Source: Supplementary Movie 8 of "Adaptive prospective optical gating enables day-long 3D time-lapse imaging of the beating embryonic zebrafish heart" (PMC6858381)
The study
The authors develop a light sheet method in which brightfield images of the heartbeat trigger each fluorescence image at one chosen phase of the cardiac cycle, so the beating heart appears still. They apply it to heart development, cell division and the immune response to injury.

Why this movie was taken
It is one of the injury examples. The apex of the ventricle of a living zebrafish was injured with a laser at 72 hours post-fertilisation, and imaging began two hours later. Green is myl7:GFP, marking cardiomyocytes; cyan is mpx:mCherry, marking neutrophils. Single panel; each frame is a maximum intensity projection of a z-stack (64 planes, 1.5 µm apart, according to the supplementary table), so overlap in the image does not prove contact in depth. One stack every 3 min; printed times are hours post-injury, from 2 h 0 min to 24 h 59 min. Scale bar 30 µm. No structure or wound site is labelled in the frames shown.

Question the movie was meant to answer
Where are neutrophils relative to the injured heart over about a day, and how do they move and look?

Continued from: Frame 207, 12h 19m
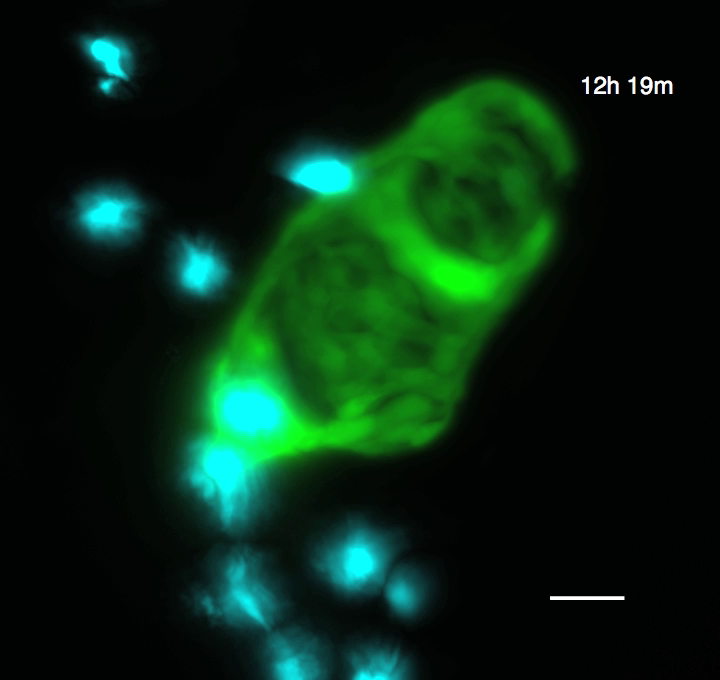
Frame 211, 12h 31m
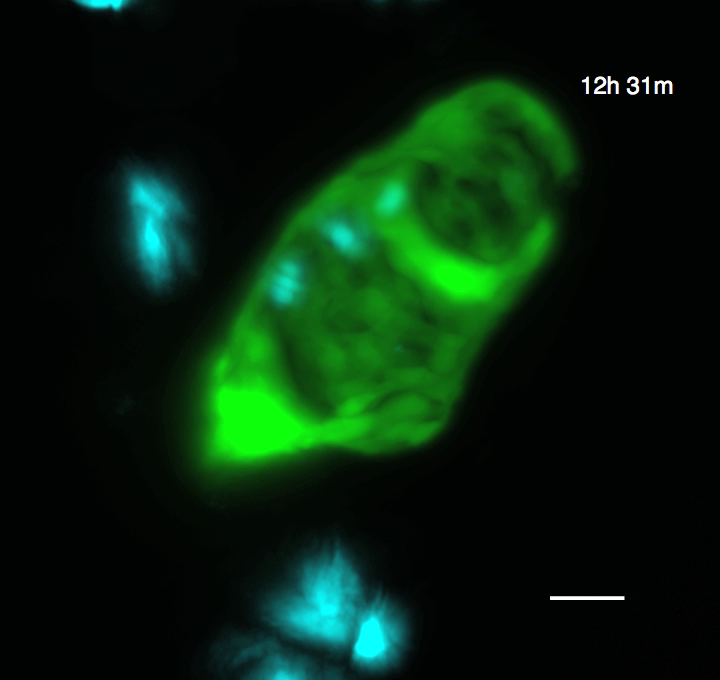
Neutrophils leave the bright wedge, ending an engagement of about an hour and a quarter. The cell overlapping the wedge is gone by 12h 22m. Another still touches the outer edge at 12h 25m, but by 12h 28m the wedge is bare, and it stays so at 12h 31m. A neutrophil that reaches the opposite corner at 12h 25m has probably backed off about 30 µm three minutes later. Near-synchronous departure fits fading cues, desensitisation or chance, and nearby cells remain available to return.

At the same time traffic shifts toward the other end of the heart. Neutrophils crowd outside the margin near the bright band at 12h 22m, and a large mass meets the far rim of the dim end at 12h 25m, thinning by 12h 28m. If the wound lies at this end, this is a brief gathering close to it. Several mCherry signals overlap the body of the heart at 12h 22m and 12h 25m, fade to a faint trace at 12h 28m, and return as three compact spots at 12h 31m. One spot looks banded, perhaps because the cell moved between planes, so passage through the lumen is plausible; a single moving cell might even be recorded more than once. The muscle is unchanged.

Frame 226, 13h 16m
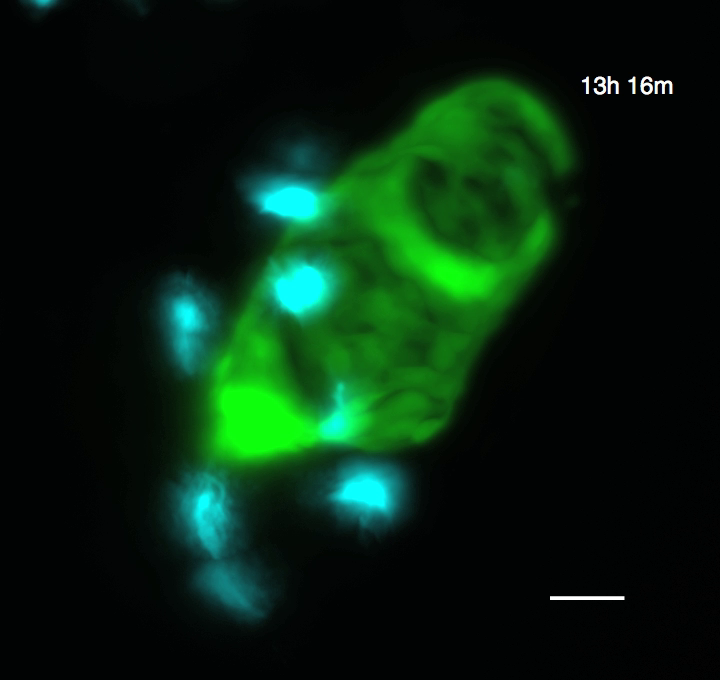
Neutrophils return to the heart in force, at first along its wall more than at the bright wedge. At 12h 34m a dotted arc of mCherry curves around the outside of the dim end, best explained by one cell swept along while successive planes were taken. In other injured larvae neutrophils have been seen propelled around the heart by its beat (PMC7604347). The three compact spots over the heart are gone by 12h 37m, consistent with lumen transit. A pair descends beside the flank, cells touch the wedge from 12h 46m to 12h 52m, and the wedge is bare again by 12h 55m. Several large neutrophils then converge on the upper flank by 13h 1m. Only a faint, lobed signal remains there at 13h 7m, so this cluster is as short-lived as others. Mutual signalling or a favoured entry path could gather them without a local wound.

A bright cell over the heart probably crosses to the wedge's inner end at about 4–6 µm/min. mCherry persists there at 13h 16m with a thin process, although a neutrophil from beyond the margin could have replaced it. An angular, changing cell also probably wanders mid-heart at 5–7 µm/min, favouring crawling over drifting in blood. The muscle is unchanged.

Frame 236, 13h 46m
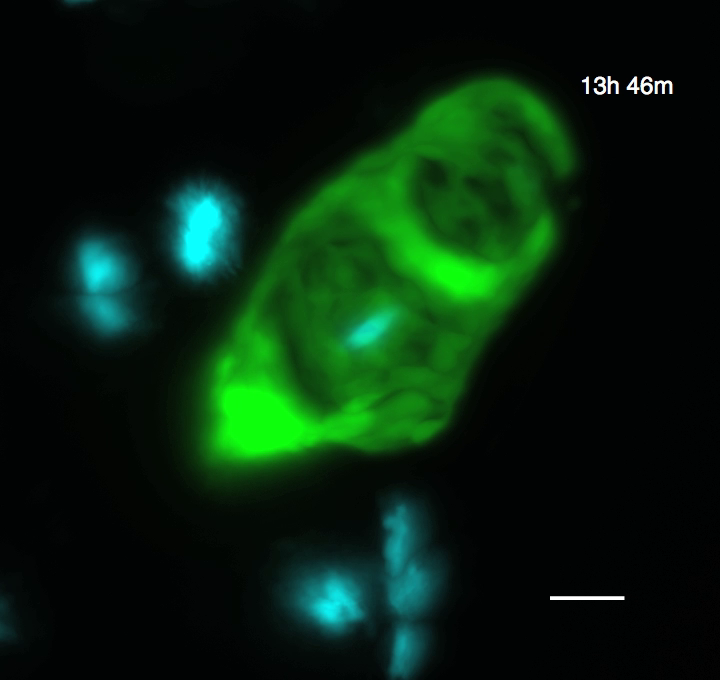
Neutrophils make another brief, coordinated visit to the bright wedge, then withdraw. Between 13h 16m and 13h 22m, one cell descending the flank and another from beyond the tip probably converge at 5–6 µm/min onto the wedge's outer side. Both still overlap it at 13h 25m, but reach only its margin by 13h 31m. The wedge is bare by 13h 40m. If matched correctly, both then leave back along and away from the flank at about 5–9 µm/min. Exit by one route suggests active retreat, by reverse migration or lost attraction, though the tissue path alone could guide it. Neutrophils beyond the heart's wedge-side margin gather without joining in.

Over the heart, a large neutrophil shuttles along the upper flank at 3–10 µm/min and has probably stepped off it by 13h 46m. Compact signals over the dim end and the middle of the heart come and go between 13h 19m and 13h 28m, favouring blood transit. A narrow mid-heart signal at 13h 37m is missing at 13h 40m, a compact cell lies about 20 µm away at 13h 43m, and a narrow one returns near the first site at 13h 46m. Successive cells in the lumen would explain this better than one cell that stays. The muscle is unchanged.

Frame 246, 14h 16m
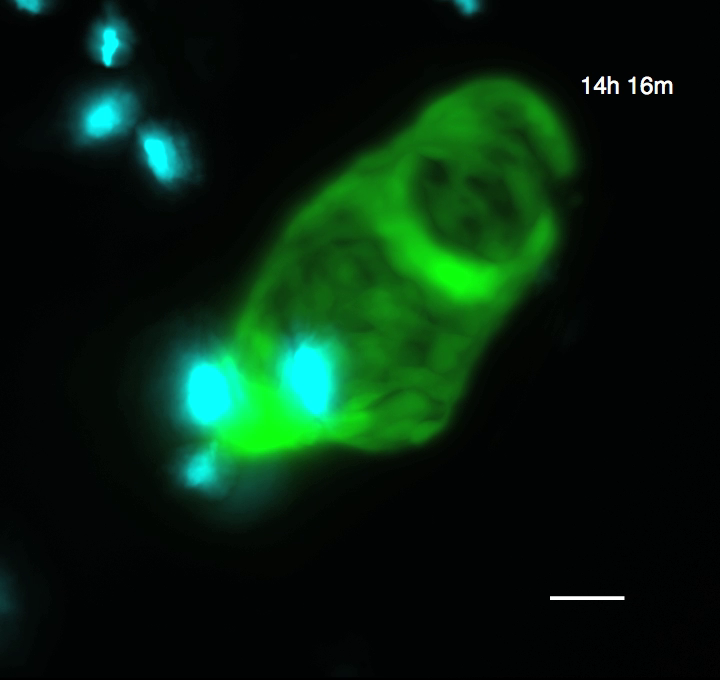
Neutrophils stay off the bright wedge for most of this half hour, then return suddenly. One hovers just beyond the tip at 14h 1m but is gone by 14h 7m. At 14h 10m a bright cell straddles the flank and an elongated signal overlaps the heart nearby. At 14h 13m a large, bright cell covers the wedge tip, and at 14h 16m two bracket the wedge while a smaller one meets its tip. The stack between shows no cells at intermediate places, so the later pair cannot safely be traced to the flank. Some may have come from deeper tissue or from beyond the tip. Other neutrophils along the flank probably retreat meanwhile, so attraction remains selective.

On the opposite side, a neutrophil trailing a thin process passes the far corner and probably runs alongside the wall toward the dim end, at 7–10 µm/min, consistent with polarised crawling. The mid-heart cell is gone by 13h 52m, when one overlaps the bright band only briefly. The muscle keeps its form; overlying mCherry probably masks part of the wedge.

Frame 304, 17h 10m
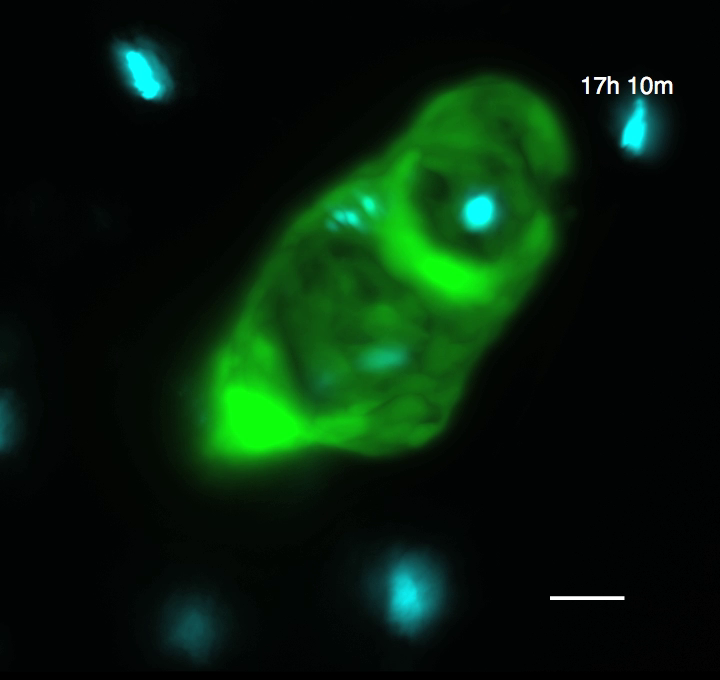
Neutrophil engagement at the bright wedge thins over these three hours, in ever rarer visits. Two cells still meet its tip and inner end at 14h 19m, and others reach the inner end at 14h 34m and again at 14h 46m–14h 49m. One covers the inner side at 15h 43m, and fainter cells touch the tip between 15h 46m and 16h 16m. The last is a large, bright cell that covers much of the wedge at 17h 1m and is gone three minutes later. Cells touch the wedge in about a third of stacks in the fifteenth hour after injury and a tenth in the seventeenth. Several neutrophils remain beyond the heart's wedge-side margin and along the flank, so local attraction may be waning rather than supply.

Visits elsewhere continue. A bright cell meets the heart wall away from the wedge at 14h 28m and another at 16h 40m. Compact signals over the dim end and the middle of the heart change at nearly every stack. By 17h 10m a round cell overlaps the dim end, and a row of small bands nearby could be one cell moving between planes, favouring lumen transit, or several fragments. The bright band around the dim end begins to thicken gradually, from beat-phase drift, growth or repair; the muscle shows no other clear change.

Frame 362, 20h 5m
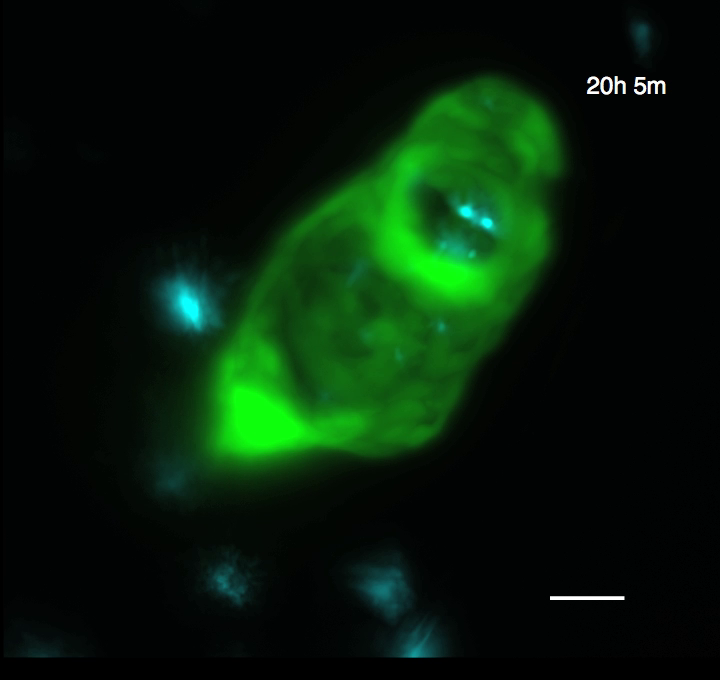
Neutrophils still patrol around the heart, but they engage the bright wedge even less. No cell touches it for two hours after 17h 1m. A bright cell then comes up near the tip at 19h 8m, and cells touch only the outer edge at 19h 11m and 19h 17m before leaving, which fits waning attraction. By 20h 5m one neutrophil sits close to the flank and fainter ones lie beyond the tip, so supply persists. A neutrophil with short branches also lies along the opposite wall at 19h 8m and moves toward the far corner over the next minutes.

Signals over the heart change at nearly every stack: an elongated cell mid-heart at 17h 40m, at least five compact signals at 18h 19m, then bright paired spots over the dim end at 20h 5m. Because successive planes come from different heartbeats, one drifting cell could appear as several spots, so blood transit is plausible; in other larvae this injury raises the number of circulating neutrophils (PMC7604347).

The bright band encloses more of the dim end at 20h 5m. The change has been gradual over hours, unlike the sudden jump seen earlier, so slow drift of the captured beat phase, growth or repair are all possible; the wedge is unchanged.

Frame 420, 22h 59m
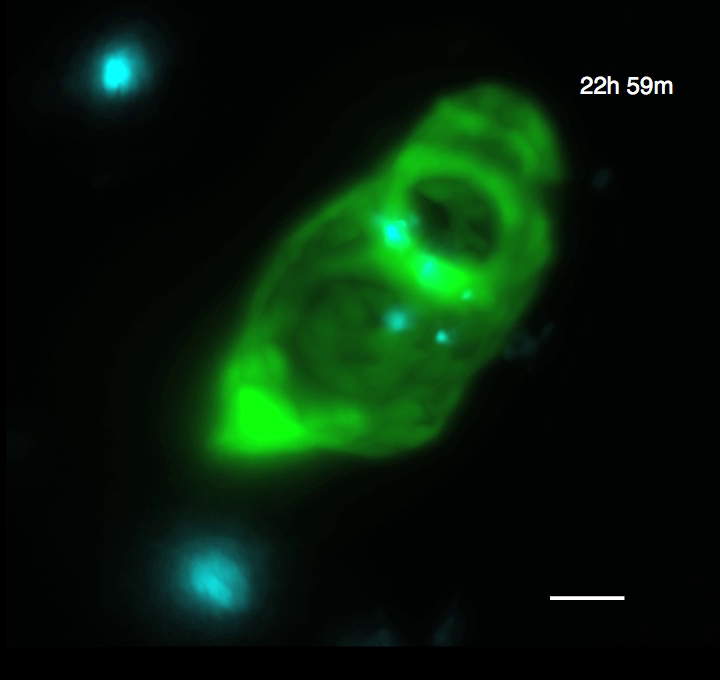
Neutrophils now touch the bright wedge only in isolated moments: one overlaps its inner end at 20h 23m and one meets its tip at 20h 32m, and none follows up to 22h 59m. Supply persists but is sparser, since a faint cell lies beyond the tip at 20h 35m and 22h 29m and a large, bright one about 50 µm away at 22h 59m. Waning wound cues fit, as in other resolving wounds, and so does a loss of neutrophils from the surrounding tissue.

Signals over the heart are now more frequent than those at the wedge, and they fall over the dim end and the middle of the heart, seldom over its margins. A large oval cell overlaps mid-heart only at 20h 35m, and another at 22h 29m. By 22h 59m, compact spots run from the bright band into the middle of the heart. This turnover within the area of the chamber favours blood-borne transit, with one cell perhaps recorded in several planes, but wall-crawling cells or fragments remain possible.

The bright band closes further around the dim end throughout, so this is a sustained trend; phase drift, growth or closing of a wound could explain it.

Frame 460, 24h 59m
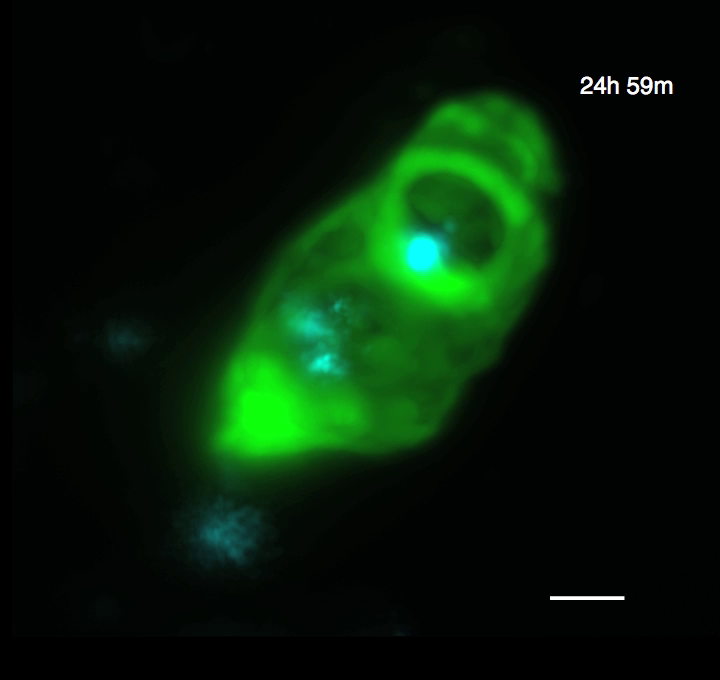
A day after injury, neutrophils still patrol around the heart but seldom meet the bright wedge. One touches its outer edge at 23h 8m and another at 24h 26m, each for a single stack. Fewer cells occupy the surrounding tissue: in the last hours mCherry covers less than a third of the area outside the heart that it covered around 8–14 h. One lies just off the far corner at about 23h 20m, and a diffuse one sits about 30 µm beyond the tip at 24h 59m. Waning wound cues and departure of cells both fit; fading of the reporter could add to the drop, though the brightest cells still saturate.

mpx:mCherry signals over the heart have not declined. They change at every stack, from large bodies mid-heart at 23h 20m to scattered spots at 23h 38m and a bright, round body at the border of the dim end at 24h 59m. Signal just inward of the wedge at 23h 38m and 23h 59m is absent in stacks between them, so repeated capture of passing cells explains it better than adhesion. This turnover favours blood transit.

The bright band now encircles the dim opening and the earlier gap in its rim is less distinct. Laser lesions in other larvae largely close by 24 hours (PMC9616726), so repair is possible, but slow drift of beat phase could look the same.

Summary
The embryonic heart pumps blood through a muscular atrium and ventricle, outlined by myl7:GFP. Neutrophils, marked by mpx:mCherry, crawl through nearby tissue and respond to cues from damaged cells. The wound is unlabelled: the heart shows an intensely GFP-positive wedge at one end and a dim, GFP-poor opening bordered by a bright band at the other. Loss of GFP marks this lesion in other larvae (PMC7604347), and macrophages mass around or beside such an opening in the study's sister movies, so the dim end is the likelier wound. Neutrophils moved along the flank and past the wedge in bouts. They touched the wedge in about a third to four-fifths of stacks in most hours up to 14h, with the longest unbroken engagement from 11h 10m to 12h 25m, and in a tenth or fewer after 16h. On the dim end, one neutrophil crossed the rim at 8h 24m, dwelt for two hours and left along the heart's edge by about 11h 4m. Late on, neutrophils around the heart thinned while transient signals over it continued, many probably blood-borne. A rim gap appeared at the dim end by 7h 42m and the bright band slowly closed around the opening after 15h; repair and beat-phase drift cannot be separated.

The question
The movie answers partly. Neutrophils stayed around the heart all day, streaming along one flank in both directions and past the bright wedge, most densely between about 9h and 13h 30m (11h 43m is a clear example), and rarely touched it after 16h. Most moved at roughly 2–10 µm/min if matched correctly. The neutrophil that can be followed best, over the dim end (8h 57m, 10h 49m), changed shape constantly and moved at about 3 µm/min. Crawling cells were often elongated, angular or branched, while others, especially compact signals over the heart, were rounded (24h 59m). Without a marked wound, pre-injury frame or uninjured control, injury-driven recruitment cannot be separated from patrol. Projection leaves contact and depth unproven.

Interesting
1. The wedge may be a station on a neutrophil route and not the wound. Neutrophil positions form one band running along the flank, across the wedge's outer side and beyond its tip, while its GFP is the brightest in the heart. In other larvae neutrophils patrol the pericardium, mostly around the outflow end (PMC7604347). I am moderately confident of the route, less so of the anatomy. A brightfield view before and after the laser, with a pericardial marker, would settle it.

2. One neutrophil stayed on the muscle for about 2 h 40 min (8h 24m–11h 4m), mostly over the dim end, while wedge visitors exchanged. This is close to the mean stay of 178 min reported on injured ventricles (PMC7604347). I am confident of the track, not of its cause. Three-dimensional tracks against a lesion marker and sham-injured hearts could test whether damage holds such cells.

3. After about 17h, signals inside the heart outline persisted while those in the surrounding tissue fell. Many lasted a single stack or formed rows of spots, as expected of cells carried by blood and caught in several planes. I am moderately confident that two populations, crawling and circulating, are present. An endothelial reporter, single planes and faster imaging could separate lumen, wall and fragments.

